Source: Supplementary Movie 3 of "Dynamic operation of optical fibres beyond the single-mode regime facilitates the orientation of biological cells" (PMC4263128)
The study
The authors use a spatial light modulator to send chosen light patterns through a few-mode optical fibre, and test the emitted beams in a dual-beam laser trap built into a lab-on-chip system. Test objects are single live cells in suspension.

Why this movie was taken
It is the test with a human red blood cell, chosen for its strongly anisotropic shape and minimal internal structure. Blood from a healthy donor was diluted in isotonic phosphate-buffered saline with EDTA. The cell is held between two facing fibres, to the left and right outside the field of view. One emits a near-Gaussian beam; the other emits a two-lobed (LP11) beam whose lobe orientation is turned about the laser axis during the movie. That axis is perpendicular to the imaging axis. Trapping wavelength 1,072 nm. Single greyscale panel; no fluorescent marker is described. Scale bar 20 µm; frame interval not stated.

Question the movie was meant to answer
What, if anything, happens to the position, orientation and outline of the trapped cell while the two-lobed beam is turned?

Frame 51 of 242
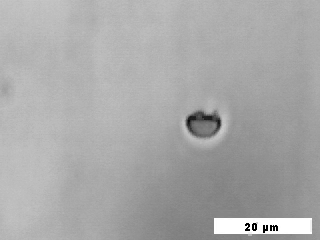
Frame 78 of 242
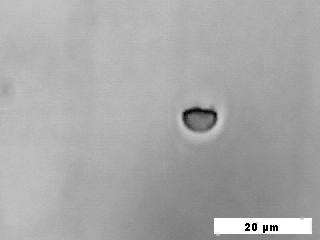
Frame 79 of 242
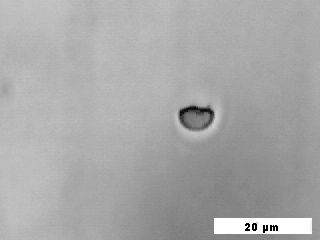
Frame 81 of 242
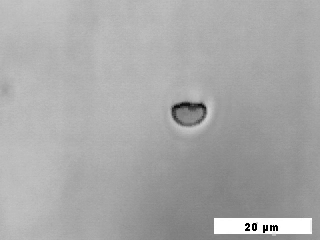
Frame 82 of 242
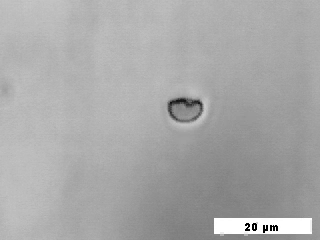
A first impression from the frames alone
The cell travels round a nearly closed loop and revisits the same places about 170 frames later, although it is now flipped. Seen: the right-most turning point comes near frame 62 and again near frame 235, at nearly the same axial position and within about 0.5 µm across the axis. The final frame lies within a few tenths of a micrometre of the place held at frame 76. The outward trip (about 78–163) swings toward the originally flattened side and back. The return (176–221) runs almost straight along the axis, so the route is an open loop and not a line retraced. Dark, strongly haloed contrast also returns. Inference: at frames 76 and 242 the cell occupies the same place with opposite orientation, so its position is probably set by the light pattern and not by which way the cell faces. The 13 µm excursion would then be a repeatable property of the turning beam, not drift. If so, the movie stops just before the next oblique run and the next roll.

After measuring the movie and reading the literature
Rolled-over red cell returns to its earlier spot
In one recording, a red blood cell held between two laser beams travels about 13 micrometres along the beam, rolls over and comes back to repeat a short stretch of its earlier path, perhaps because a two-lobed beam looks the same after half a turn.

What could not be tested comes first. There is one red cell and one return; lobe angle and beam power are not recorded. The cause of the movement is therefore inference.

A red blood cell held between two fibres was expected to roll as the two-lobed beam turned. It rolls, and it also travels. Three tracking methods give a range of 13.2-13.6 µm along the laser axis and about 5 µm across it. The cell is right-most at frames 60-61 and again at 232-233, and frames 76 and 242 are 0.33 µm apart. The outward and return legs lie 1.7-4.2 µm apart, so the route is open. A fixed speck moved under 0.1 µm. By eye the flat side is up before and down after; two numerical flip tests did not show it.

More than the end points repeats. Frames 43-71 and 213-241 overlie with 0.29-0.35 µm RMS, and all three methods choose lag 170. A reversed path fits far worse (1.06 µm), and shuffling the order of the late steps rarely does as well (P = 0.003-0.018), although the stretch was chosen after seeing the data. The detailed match is axial: five-frame steps correlate 0.93-0.95 along the axis and about zero across it. Frames 3-38 do not match their counterparts, by up to 9.7 µm. A steady cycle is not shown; the lobes may have been still until about frame 40.

The reading I prefer is ordinary. A two-lobed beam looks alike after half a turn, so a cell that followed the lobes meets a similar trap upside down. Evidence is mixed: in Movie 1 the beam centre repeats in one direction only and summed brightness does not repeat, in another wavelength and in false colour. The half-wave plate is a weak driver, since coupled power is almost flat over offsets far larger than its 65 nm orbit. Because a disc-like cell is also nearly alike after 180°, the inference that light and not orientation sets position is only partly supported.

The one comparable movie gives no support: the HL60 cell wanders 0.11 diameters and its position does not follow orientation.

The paper reports orientation only. Fig. 5b centres the cell in all four panels although comparable frames are about 6 µm apart, and the supplement tracks no cell. The nearest paper opened, on lobed fibre beams, gives forces and torques but no such path. Logging lobe angle and both powers over several turns, with a bead, would decide.

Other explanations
Rival 1: cell orientation or shape sets position. For: the fast run at 78-82 is close to the roll, and the far-left stay includes face-on views; a disc-like cell is itself nearly alike after 180°, so a return while flipped does not separate light from orientation. Against: the cell travels about 10 µm back (176-221) while staying edge-on. About 20%, perhaps combined with the first.
Rival 2: chance return during power drift, manual control or capillary flow. For: one return only; frames 3-38 do not repeat; the capillary runs top to bottom along the transverse swing; y steps do not repeat. Against: the order of axial steps repeats better than shuffled order (P = 0.003-0.018), although the stretch was chosen after seeing the data. About 18%.
Rival 3: stage drift, tracking bias or editing. Against: still speck, three agreeing estimates, no duplicates. About 2%.

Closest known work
Nearest, opened in passages: PMC7926556, modelling of LP11/LP21/LP31 forces and torque with a yeast cell rotated by an LP21 fibre beam. Same: lobed fibre beam turning a cell, forces that depend on direction relative to the lobes. Different: a single focused beam, and no path of the cell against lobe angle in the passages read.
PMC4263128 (source, opened): same cell and movie; translation not reported.
PMC7074902 (review, passages opened): dual-fibre traps and the fibre spanner, where laterally offset beams rotate a cell; fixed beams.
PMC10762230 (passages opened): multicore-fibre cell rotation; frame misalignment is handled before reconstruction; no path against beam angle seen.
PMC11226146 (passages opened): flow-driven rotation in an optical stretcher with translation fitted; no turning beam.
Left as new: only a description, in one cell, of an unreported open loop with a partly repeated return. Searches 15-17, 20-22, 27, 28 covered titles and openings only.

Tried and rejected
A check returned nothing and was replaced by a check. A whole-movie lag test favours about 200 frames with a poor fit (1.4 µm), because the early hold dominates. Flip correlation and width test did not show the flip. HL60 position-orientation match not found. Beam centre repeats in x only, and summed brightness does not repeat. "Step for step in both coordinates", in my first draft, is withdrawn: y steps do not match. The half-wave plate as a power driver is downgraded.

